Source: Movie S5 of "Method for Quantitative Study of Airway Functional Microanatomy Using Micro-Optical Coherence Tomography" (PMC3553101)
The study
The authors build a high-resolution form of optical coherence tomography (μOCT; about 1.3 µm axial and 2 µm lateral resolution) and use it to image living airway epithelium, in culture and in excised trachea, without dyes or added particles.

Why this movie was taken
It is a close view of one ciliated area in a culture of fully differentiated primary human bronchial epithelial cells from a normal donor; no treatment is described. It is a vertical cross-section, viewed from the side, in a single panel. From top to bottom the layers are air, mucus, the periciliary liquid containing the cilia, and the epithelium. Brightness is natural reflectance, with no label. Colours were added afterwards: cilia green, mucus purple; the rest is grey. Cilia tips appear as bright spots. The printed clock runs from 0 to 8.78 s, about 32 frames per second. Scale bar 10 µm (white, top right).

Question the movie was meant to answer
Seen in cross-section, what do the cilia and the mucus above them do over time, and how do their positions relate to each other?

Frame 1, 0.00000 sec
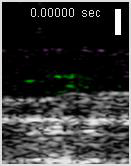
This culture rebuilds the human airway's mucociliary clearance surface. Multiciliated cells carry motile cilia whose dynein motors bend the axoneme using ATP. In airway epithelia generally, each cilium makes a stiff, extended effective stroke through the thin periciliary liquid, then a bent recovery stroke closer to the cell. Near full extension, the tips can engage or drag on the overlying mucus and move it along. The recording asks, without dye or added particles, how the tips move in this cross-section and whether the mucus moves with them.

At this instant the epithelium forms a continuous, strongly scattering layer with a gently uneven apical surface. The highest ciliary reflections lie about 7 µm above it, close to the length of a human airway cilium, so those tips are probably near full extension. Another reflection over the same patch sits only about 3 µm up, perhaps a bent cilium in recovery, though a shaft or a neighbouring cilium could also produce it. Mucus appears as sparse reflections roughly 10 µm above the highest tips, with little signal between. That gap may hold liquid or weakly scattering mucus, so contact cannot be judged. A single frame cannot show beating, its direction or transport.

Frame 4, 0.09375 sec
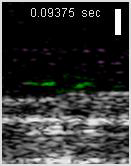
The cilia are beating: within 94 ms their reflections change height and place above an epithelium that stays put, so the motion is theirs and not a drift of the culture. The raised tips over the central cells, about 7 µm up, vanish by 0.031 s, perhaps because the cilia have finished a sweep and tilted out of the plane. Ciliary signal is then weak, about 2 µm up at 0.063 s. By 0.094 s two strong reflections have appeared: one about 5 µm above the lower cells beside the patch, the other about 3 µm above the higher cells. The two groups may therefore be at different stages, with the second bent lower, but different cilia could simply be entering the plane. Human airway cilia beat near 10-11 Hz at 37 °C (PMC4324059). At that rate about three frames would cover a cycle and no single tip could be followed.

The outermost reflection stays about 6 µm up throughout. It shows no stroke yet, so it may be a still cilium or trapped material.

Mucus reflections now also appear within the earlier dark gap, favouring weakly scattering mucus there, but they flicker and show no consistent transport.

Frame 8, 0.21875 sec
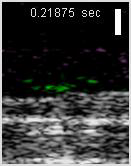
Neighbouring cilia are working at different phases. Over the lower part of the apical surface, the central group's reflection sinks in steps from about 5-6 to 3.5 µm above the cells and shifts about 3 µm sideways, as expected if the cilia bend toward the surface in recovery. The cilia over the higher cells do the opposite: they reflect about 3-4 µm up until 0.188 s, then show signal near 6 µm. Such offsets would permit a metachronal wave, but no wave direction can be read. The outermost reflection stays near 6 µm and still shows no stroke, so it says nothing about phase.

The descent takes the full 125 ms, longer than one whole cycle at 10 Hz. Either this group beats more slowly, or successive cilia are reflecting in turn.

One mucus reflection, about 17 µm above the cells, persists and stays within roughly 1 µm. That suggests little transport in this plane so far, unless it is a fixed imaging artefact. No cilium visibly reaches it.

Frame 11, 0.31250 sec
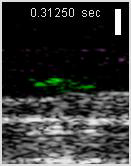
The central cilia are now re-extending, so the group that sank earlier is completing a plausible recovery and returning toward an upright position. Their strongest reflection climbs frame by frame from about 3.5 to 6 µm above cells that stay still. Fall plus rise already spans roughly 220 ms, and the tips have not yet come back to their starting position. If the same cilia reflect throughout, a full beat lasts longer than this, so they beat at less than about 4-5 Hz, slower than the usual 10 Hz, perhaps because the culture is cool. Successive cilia crossing the plane remain an alternative.

The cilia over the higher cells do the opposite: their signal peaks near 6 µm at 0.250 s, weakens, then reappears about 3 µm up. This strengthens the case for neighbours at different phases, though two groups do not establish a metachronal wave.

The persistent mucus reflection has barely moved while the cilia swept several micrometres below it. Other reflections now line up at its height with almost no signal above them, so they probably mark the air-mucus surface, though a fixed imaging artefact is not excluded yet.

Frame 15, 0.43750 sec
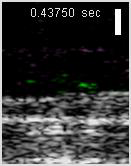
The central cilia reach full extension and sweep across their patch, as expected in an effective stroke, when a stiff cilium pushes furthest through the periciliary liquid. From 0.313 to 0.375 s, their strongest reflection moves about 6-8 µm toward the higher cells while staying roughly 6-7 µm above the surface, and at 0.375 s the raised tips form a shallow arch. Successive cilia straightening in turn, as in a metachronal wave, could give the same pattern.

The signal then weakens over the next 60 ms rather than visibly sinking, so the cilia have probably tilted or swung out of the plane; recovery itself is not seen. From the start of the last descent to this loss takes over 300 ms, so a full beat must be slower than about 3 Hz if the same cilia are reflecting.

Cilia over the higher cells stay about 3 µm up, out of step. The lined-up mucus reflections remain roughly 10 µm above the highest tips and do not follow the sweep, so neither contact nor transport is evident.

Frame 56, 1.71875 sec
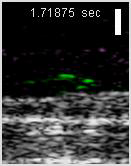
The central cilia keep the same beating pattern, and their rhythm is now clear. Tips stand about 7 µm above the surface over the same cells at 1.281 s and again now, with one low phase between, so the repeat takes roughly 440 ms. That gives about 2.3 Hz. Such a slow beat could reflect a cool culture.

Within the cycle, reflections drop by 1.375 s and stay about 3-5 µm above the cells until roughly 1.56 s, consistent with bent recovery. They then rise and, between 1.656 and 1.719 s, shift about 4 µm toward the higher cells, the same direction as the earlier sweep. This consistent direction supports an effective stroke, possibly relayed between successive cilia.

The outermost reflection stays near 6 µm through all these beats, so it is probably a still cilium or trapped material rather than part of the beating group.

Tips still peak about 10 µm below the lined-up mucus reflections. The brightest of these has shifted only a few tenths of a micrometre since 0.438 s, so the mucus surface hardly moves over three beats. Mucus deeper down flickers too much to show whether it is carried.

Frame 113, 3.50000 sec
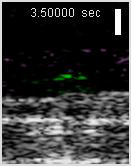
The central cilia are holding a steady rhythm: about 1.8 s later their tips again stand roughly 7 µm above the same cells. The latest cycle again takes about 440-470 ms, and four such cycles fit the interval, supporting about 2.3 Hz.

Within that cycle, the signal drops back over the lower cells and stays about 3-5 µm up for nearly 190 ms. It then rises and shifts about 6 µm toward the higher cells within roughly 125 ms. A slow, low recovery followed by a faster, extended effective stroke would push fluid toward the higher cells, although tips entering and leaving the plane could contribute. Cilia over the higher cells rise roughly 60 ms earlier, a phase lead that does not prove a metachronal wave.

Mucus now shows signs of being carried the same way. Faint reflections below the lined-up surface row drift toward the higher cells at a few micrometres per second; one appears to travel about 4 µm between 2.1 and 3.5 s. The surface row itself creeps only a few tenths of a micrometre. Some mucus reflections lie within about 2 µm of full tip height, close enough for the strokes to drag on them, though contact is not resolved. The outermost, non-beating reflection weakens after about 3 s.

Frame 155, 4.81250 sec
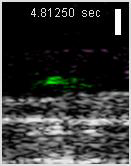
The central cilia are keeping their rhythm, with tips again about 7 µm above the cells after three cycles of roughly 440-460 ms. They now stand about 4 µm closer to the lower cells than at 3.50 s, an earlier point in the stroke.

The latest cycle repeats the asymmetry: reflections take about 250 ms to sink to 4 µm and shift toward the lower cells, then rise and swing back within 125 ms, supporting slow recovery and a faster effective stroke.

Cilia over the higher cells brighten near 6 µm about 220 ms before the central group peaks, a longer lead than before, so the two groups are probably not locked in phase. Their raised signal also shifts toward the lower cells, opposite to the inferred stroke. An antiplectic wave, the most effective kind for mucus transport in models (PMC5845650), would look like this, but so could out-of-plane motion or two groups with separate rhythms.

The mucus keeps edging along the inferred stroke. A faint reflection below the surface row moves roughly 3 µm toward the higher cells between 3.5 and 3.9 s, while the surface row has crept nearly 1 µm that way since the start over an epithelium that has not moved. The surface row is therefore no fixed artefact. The non-beating outermost reflection is largely gone after 4 s: it has left the plane, or the material it marked was carried off.

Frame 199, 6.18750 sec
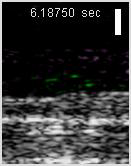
The central cilia are finishing an effective stroke and keep the same slow rhythm, so the patch's mechanics look unchanged after 1.4 s. Within the latest cycle, roughly 410 ms long, their reflections stay 3-4 µm above the lower cells for about 100 ms, as in bent recovery, then climb to 7 µm within about 100-150 ms. The raised tips form an arch and shift toward the higher cells; now they dim and break into separate reflections, probably as the cilia fall out of alignment or tilt out of the plane.

Cilia over the higher cells peak at 5.813 s, about 310 ms before the central group but also soon after its preceding sweep. With offsets this large and this variable, a lead cannot be told from a lag, so no wave direction follows from it.

Mucus below the surface is moving, again toward the higher cells and at a few micrometres per second. One faint reflection travels about 2 µm within 0.4 s from 5.5 s, and another over the lower side seems to cover about 3.5 µm in the second from 5.5 s. The surface row above creeps only about 0.3 µm in this interval. The effective strokes probably drag the deeper mucus, while the top of the layer lags, though material crossing the plane could blur this difference.

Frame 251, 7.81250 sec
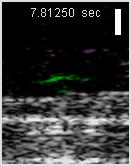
The central cilia are extending again as a group after several more beats. The latest cycle still takes about 440 ms, so there is no sign of the patch tiring. Their reflections lie low, mostly 2-4 µm above the cells, from 7.594 to 7.656 s, then rise within about 150 ms to a continuous arch, with its crest 7-8 µm up.

The rise is not simultaneous. Tips on the side nearer the higher cells stand up first, and about 60-120 ms later those on the lower side join them. Read as one population, this would be staggered activation running opposite to the stroke, as in an antiplectic wave. But the lower-side crest itself still moves about 3 µm toward the higher cells as it reaches full height, so the stroke direction appears unchanged. The early tips may belong to the neighbouring group, whose timing against the central one has varied from beat to beat.

The brightest reflection of the surface row sits about 10 µm above the tips and has hardly moved within this interval. Faint mucus below it still tends to drift toward the higher cells, but over this interval alone the drift barely stands out from flicker.

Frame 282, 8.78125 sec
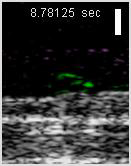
The central cilia complete one more slow beat and end the recording near full extension, having held about 2.3 Hz with no sign of slowing; if anything, the later beats come slightly faster, about 430 rather than 450 ms apart. In the last cycle, their raised signal fades by 8.406 s. Over the next 160 ms a strong reflection sits over the lower cells and sinks from 5 to 3.5 µm, as in bent recovery. From 8.625 s it climbs to about 7 µm and shifts about 6 µm toward the higher cells within 160 ms. This again supports an effective stroke in that direction, though successive tips could still relay the signal.

Cilia on the higher side are now 3-4 µm up, yet stood near 6 µm one cycle earlier, when the central tips were also raised. The offset is not fixed: over the recording this group rises less regularly and at a slower dominant rate, about 1.8-2 Hz, so it beats largely on its own rather than in a steady metachronal wave.

The lined-up mucus reflections exchange brightness and, since the start, have crept about 1.5-2 µm toward the higher cells while the epithelium stayed still. Over the whole recording, faint mucus beneath them drifts the same way at about 3 µm/s. Beating is therefore accompanied by slow net mucus transport along the inferred stroke.

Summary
Airway cilia clear mucus by turning dynein motor activity into an asymmetric beat: in general, an extended effective stroke pushes liquid and mucus, and a bent recovery stroke returns near the cell. Here the epithelium stays in place while the central cilia repeat the same motion about 20 times in 8.78 s, roughly every 440 ms (2.3 Hz), with no sign of slowing.

At one fixed site over the lower cells, reflections sink from about 6 to 3.5 µm above the surface, then rise to about 8 µm and disappear for roughly 100 ms. With the sweeps seen at 0.31-0.38, 1.66-1.72 and 8.63-8.78 s, this fits low recovery followed by an extended stroke toward the higher cells. Fall and rise differ only modestly in duration there, so path supports this reading better than speed. Cilia over the higher cells beat less regularly and more slowly, at about 1.8-2 Hz, so their offset from the central group keeps changing and no steady metachronal wave is established.

The mucus moves the same way as the inferred stroke, but far more slowly than the tips. Faint mucus below the surface drifts at about 3 µm/s, while the lined-up reflections at its top creep at about 0.2 µm/s.

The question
The movie answers most of this. The tips cycle regularly between low and extended positions (re-extending at 0.313 s, extended at 1.719 and 8.781 s).

The mucus neither rises and falls nor swings visibly with each beat; it drifts steadily. Its top row, probably the air-mucus surface, stays about 10 µm above the highest tips and shifts about 1.5-2 µm toward the higher cells over the recording, while the epithelium does not move. Fainter mucus beneath it, down to within a few micrometres of full tip height, drifts the same way. The drift is clear over seconds but hard to read in any single beat, and it was not detectable in the first 1.7 s. At 3 µm/s, mucus advances about 1.3 µm per beat, against a tip sweep of roughly 6 µm. Contact between tips and mucus is not resolved. These sideways distances assume the same scale as the vertical bar.

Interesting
First, the mucus nearer the cilia moves faster than its top. This fits strokes dragging the lower mucus while a stiff or pinned surface lags. I am confident of both drifts and their shared direction, less so of the cause, because reflections flicker and may cross the plane. Even the faster drift is slow beside transport of about 14-27 µm/s in human bronchi imaged by this method (PMC11444503). Tracking for minutes, then stopping the cilia or hydrating the mucus, would test it.

Second, the beat is steady but slow compared with about 11 Hz in human nasal cells at 37 °C (PMC4324059) and 18 Hz in bronchial cultures (PMC5799192). I am confident of the repeat rate, not its cause. Cooling slows the beat (PMC4324059). Mucus load alone looks a weaker explanation, since a viscous dextran load slowed cultured human airway cilia by only about 17% (PMC5153504), though mucus is not dextran. Imaging at controlled temperatures, before and after mucus removal, would separate these.

Third, two patches a few micrometres apart keep different rhythms. In human bronchi, mucus moves about twice as fast where beating is metachronal (PMC11444503), so poor coordination may help explain the slow transport here. My confidence is moderate, because cilia moving through the plane could distort the slower rhythm. A third, outermost reflection near tip height never beat and was largely gone after 4 s, so it was probably a still cilium or trapped material. Fast top-view imaging with side-view μOCT would show which neighbours share a phase.

